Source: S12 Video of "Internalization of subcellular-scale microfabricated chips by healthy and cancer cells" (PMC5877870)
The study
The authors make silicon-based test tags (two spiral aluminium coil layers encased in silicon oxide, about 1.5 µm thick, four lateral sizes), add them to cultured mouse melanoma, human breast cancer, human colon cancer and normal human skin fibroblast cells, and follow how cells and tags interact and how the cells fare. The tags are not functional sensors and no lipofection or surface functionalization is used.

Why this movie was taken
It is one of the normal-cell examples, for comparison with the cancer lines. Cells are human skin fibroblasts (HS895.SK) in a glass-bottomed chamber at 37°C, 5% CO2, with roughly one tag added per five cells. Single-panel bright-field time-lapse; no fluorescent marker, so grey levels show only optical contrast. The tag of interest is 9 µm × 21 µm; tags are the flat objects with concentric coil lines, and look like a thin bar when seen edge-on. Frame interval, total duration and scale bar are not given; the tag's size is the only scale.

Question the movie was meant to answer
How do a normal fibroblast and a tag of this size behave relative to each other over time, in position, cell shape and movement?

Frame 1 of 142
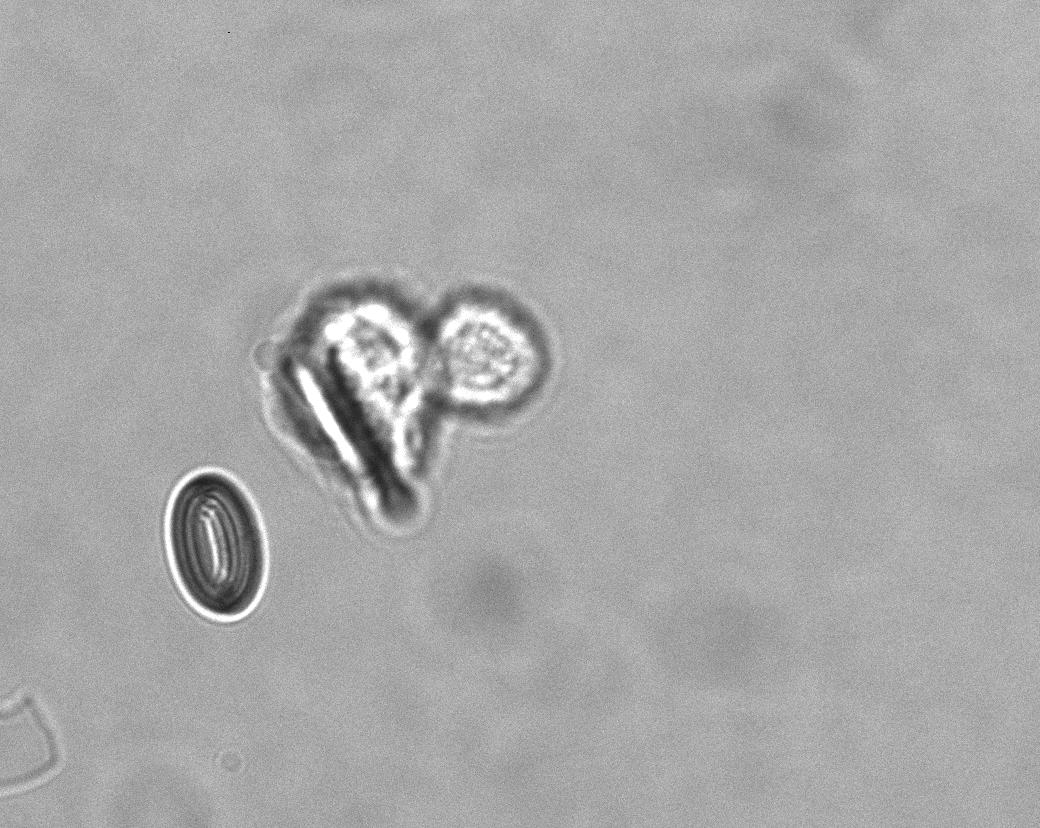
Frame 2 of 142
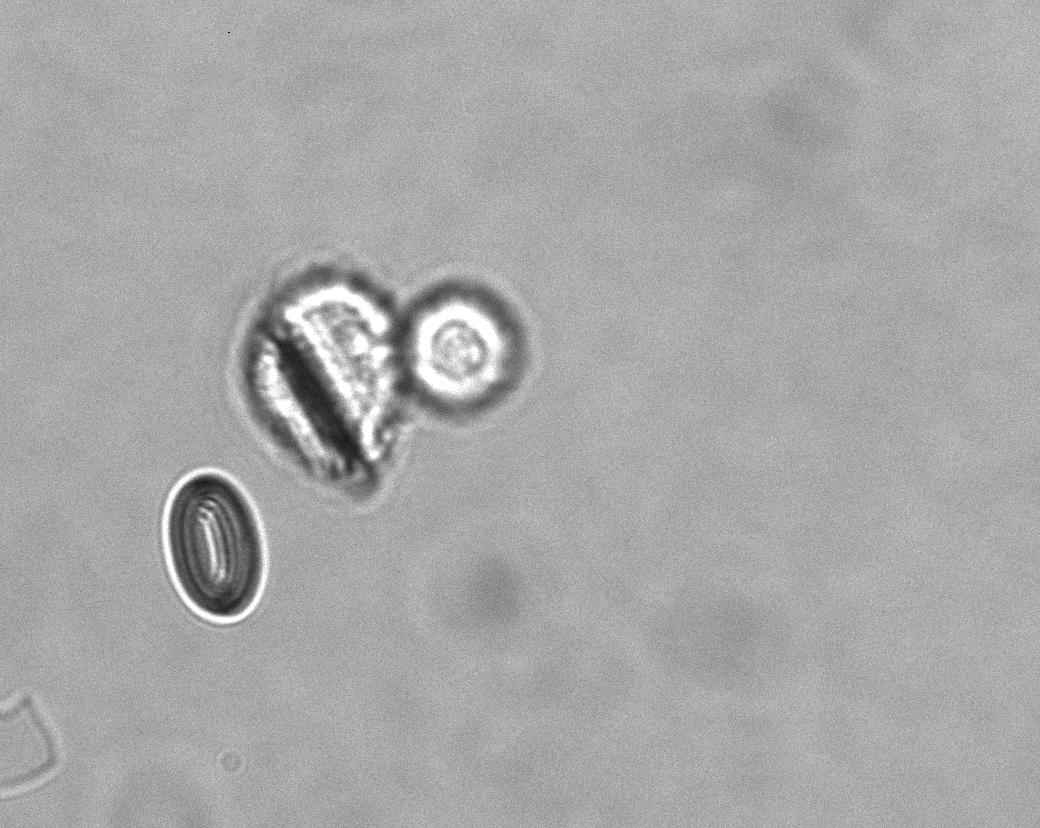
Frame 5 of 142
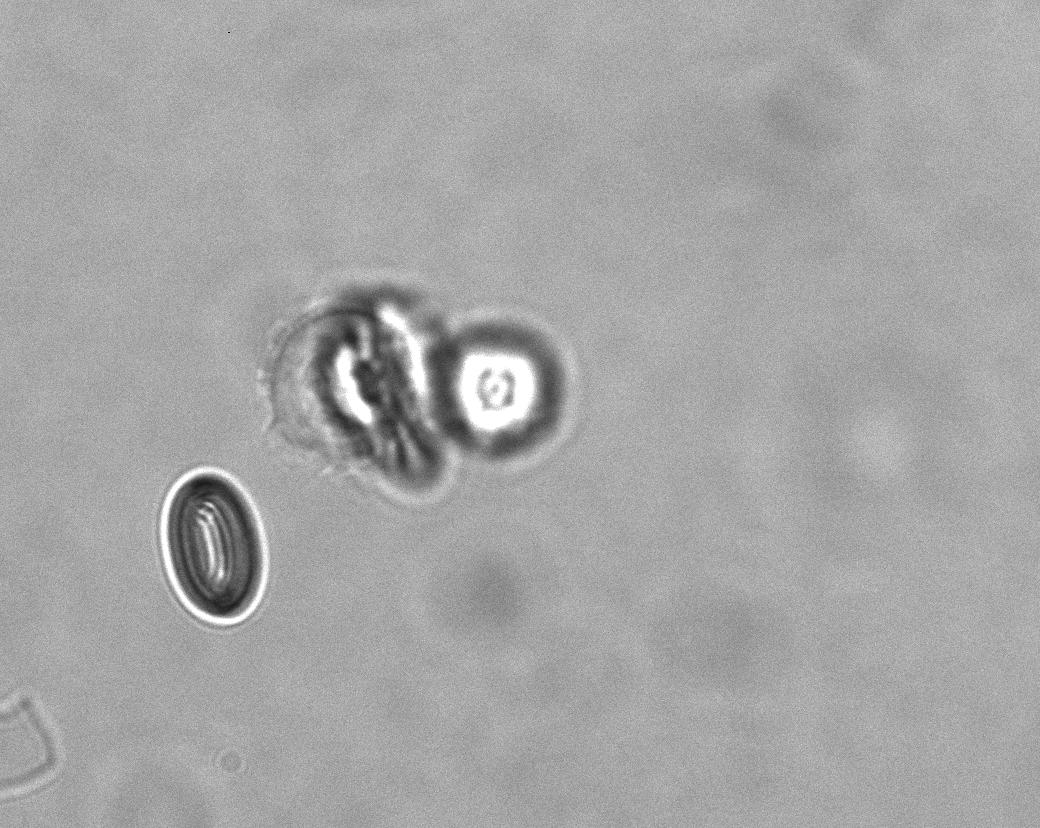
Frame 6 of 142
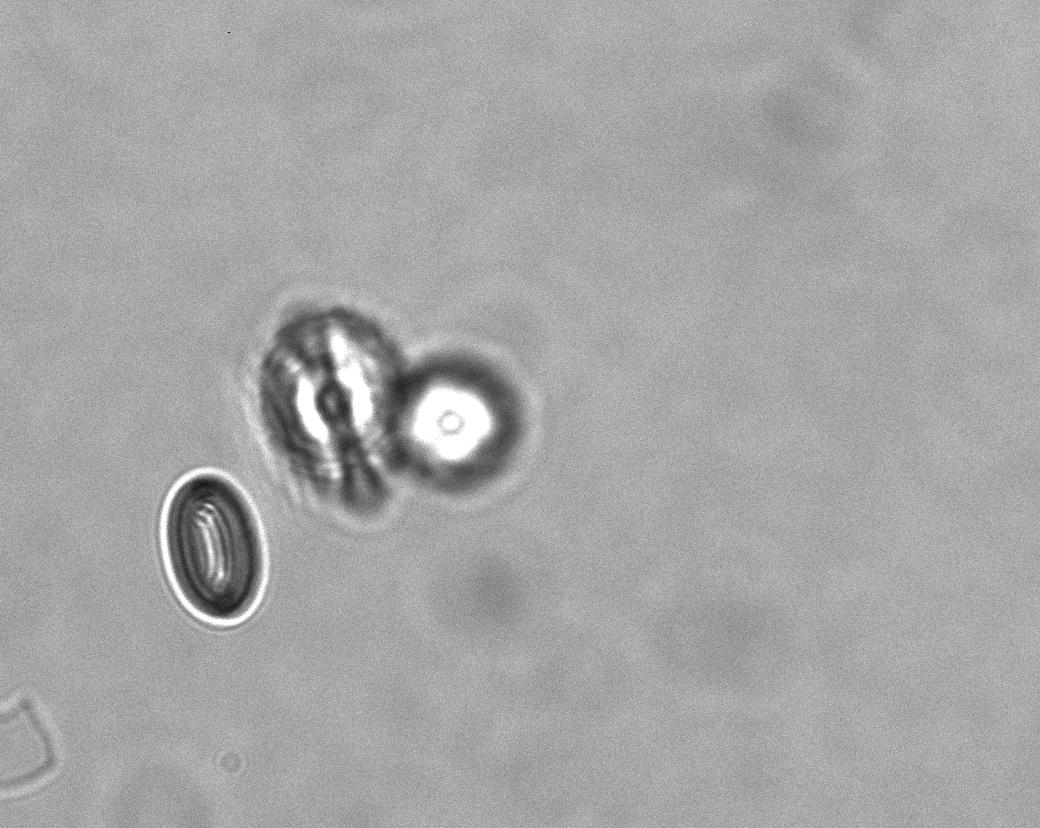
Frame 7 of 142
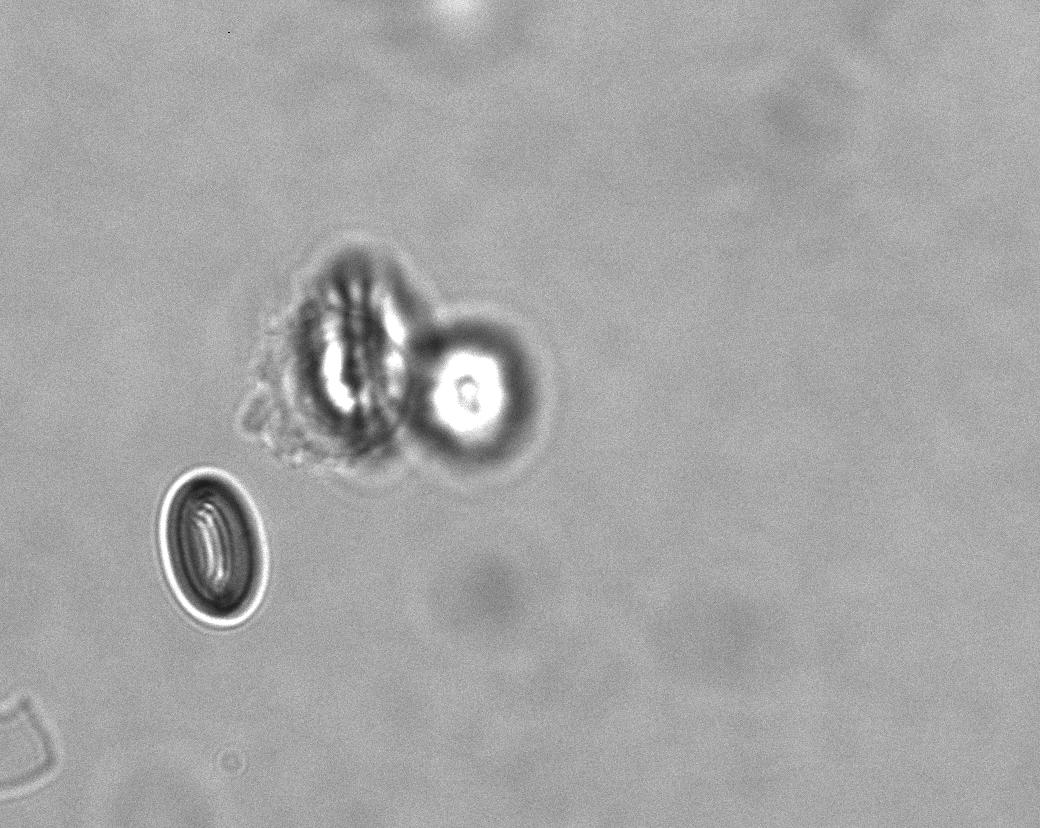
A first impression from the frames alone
The tag turns mostly in one sense, for perhaps 300°, until the cell polarises; the neighbour orbits in the same sense. Seen: the tag's long axis leans upper-left at frame 1, is near vertical by 7-12, leans right by 22-33, and is near horizontal at 45 and 57. It passes through horizontal at 61, is steep the other way by 69, near vertical again at 85 and horizontal by 97-101. Read by the smallest turn at each step, most of this is clockwise, about 300° by eye, with short reversals (around 9, 41-53 and 69-82). Over about the first 45 frames the neighbour also moves clockwise around its partner, from right, to below, to left. From about 105 to 142 the cell crawls and the tag only wobbles by about 15°. The notes list the turns singly but do not join them. Known: adherent fibroblasts can build chiral, swirling actin, and nuclei can rotate in unpolarised cells. Inference: the rigid tag may be reporting a handed cortical or cytoplasmic flow that stops when the cell polarises. A chance run of rocking steps in a loosely anchored pair is the main alternative.

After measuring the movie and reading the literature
A chip turns 300° before its cell spreads
In one movie, a silicon chip carried by a human skin fibroblast turned about 300° clockwise while the cell and its neighbour jostled and spread, then nearly stopped; chips in two cancer-cell movies made large turns the opposite way, so nothing here shows a built-in handed swirl, and the cause was not tested.

The cause of the turn was not tested: the cell body's own rotation was not tracked independently, there is no actin or nuclear label, and image handedness and frame interval were not found. What follows separates what is seen from what is inferred.

Seen, in one tag of one fibroblast pair. The tag's long axis goes from 61° to 360° between frames 1 and 101, a net 298° clockwise, in steps never above 27.5°. The end-for-end ambiguity is therefore harmless unless a large turn happened between frames. Reversals are small: about 20° at 38-41, 26° at 48-54 and 20° at 69-80. After frame 101 the tag only wobbles, with rms step falling from 7.4° to 2.6°. Drift and tracking do not explain this; the free tag nearby keeps its axis through frame 51. The neighbour moves clockwise from right to below to left, about 180°, against about 110° for the tag. The pair moves together but is not rigid. The fastest turn, 65° in three frames, comes at 82-85, as a rounded body becomes two lobes and then separate bodies: a neighbour emerging or a division.

The handed-flow interpretation is not supported. Tags in S2 (melanoma, -299°) and S10 (colon cancer, about -195°) swing counter-clockwise, and three tags with 5-day fibroblasts give +116, +39 and -78°. Two of these movies are other cell types, so they do not settle fibroblast handedness. The nearest opened paper has fibroblast swirling counter-clockwise on large islands; this tag turns clockwise earlier and is still at 1430-1680 µm². Caco-2 cells do rotate clockwise, with beads attached.

Against my own reading, passive turning with a tumbling cell (about 70%): 66 of 100 steps are clockwise, and sign-flip tests give p from 0.0007 to 0.06 depending on block length, so some persistence is likely, though the case was picked after viewing. Tags in already spread cells in S13 and S2 still turn, so spreading alone does not explain the stop. Turning also does not fall steadily with footprint. Active pair rotation of arbitrary sense gets about 17%, handed flow about 8%.

'Polarises' should read 'spreads': the late cell is broad, aspect ratio 1.1-1.45. The source paper says only that S12 monitors a healthy cell after internalisation; the two fibroblast figures opened show no angles. A useful test would be many end-marked tags in spreading fibroblasts, with known image orientation and tracked nuclei.

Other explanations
1. Handed cortical or cytoplasmic flow reported by the tag (about 8%). For: mostly one-way turn before full spreading; S13 includes clockwise turns (2 of 3 tags). Against: opened work has human foreskin fibroblasts swirling counter-clockwise, favoured on 1800 µm² islands, while this tag turns clockwise earlier and is still at 1430-1680 µm²; S2, S10 and 1 of 3 S13 tags turn counter-clockwise. Two of these are other cell types, so they test a general rule, not fibroblast handedness; image handedness is undocumented.
2. Active persistent rotation of the pair, random sense (about 17%). For: neighbour and tag turn together in frames 1-48; persistence test. Against: unequal angles, three reversals, and cells overlap after about frame 49 so the pair cannot be followed.
3. Tracking or drift artefact (under 2%). Against: two methods agree, small steps, free tag steady in frames 1-51.
4. Cell division at 82-90 turning the tag (contributing cause, not exclusive). The two-lobed shape resembles cytokinesis, but the neighbour emerging from below would look the same without a nuclear marker. It covers at most about 65-90° of the turn.

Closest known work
Nearest opened: PMC6432717 (selected passages): fibroblasts on adhesive islands develop chiral actin swirling and nuclei follow, counter-clockwise. Same: a large body rotating in a fibroblast. Differs: sense, spread area, confined single cells, labelled actin.
PMC12387757 (selected passages): isolated Caco-2 cells rotate nucleus and cytoplasm clockwise at about 50°/h for more than 8 h, and beads on the dorsal membrane also rotate; cites MDCK cells in 3D rotating either way. Same: one-way turning reported by an attached particle. Differs: epithelial, many cells, consistent sense.
What is left as new: only the description of one rigid, cell-length chip turning about 300° in one spreading fibroblast pair, without a tested cause.
Abstract openings only: PMC9922260, PMC9943890 (rotating epithelial colonies), PMC5638882 (internalised gold nanorods), PMC8446022, PMC7279308 and PMC11339096 (internalised silicon chips; the openings do not mention rotation).

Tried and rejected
Dark-object segmentation for the whole movie: fails in about frames 1-37 and again around 80 where the tag merges with the cell rim; replaced by a structure tensor with overlays.
S13 tag d: net -277°, but steps up to 78° make it ambiguous and it ends on bare glass; not counted.
S1 angle is noisy (coherence down to 0.31); used only as a range. S10 fit drifts off the tag in some frames, so its angle is approximate.
S11 tag looks round, no in-plane axis.
'Turning stops because the cell spreads' as a general rule: rejected, since S13 and S2 tags turn in spread cells.
Searches for doublet rotation, nuclear rotation in fibroblasts and internalised-particle rotation gave no closer match; the doublet searches returned mostly unrelated papers, so absence is weak evidence.

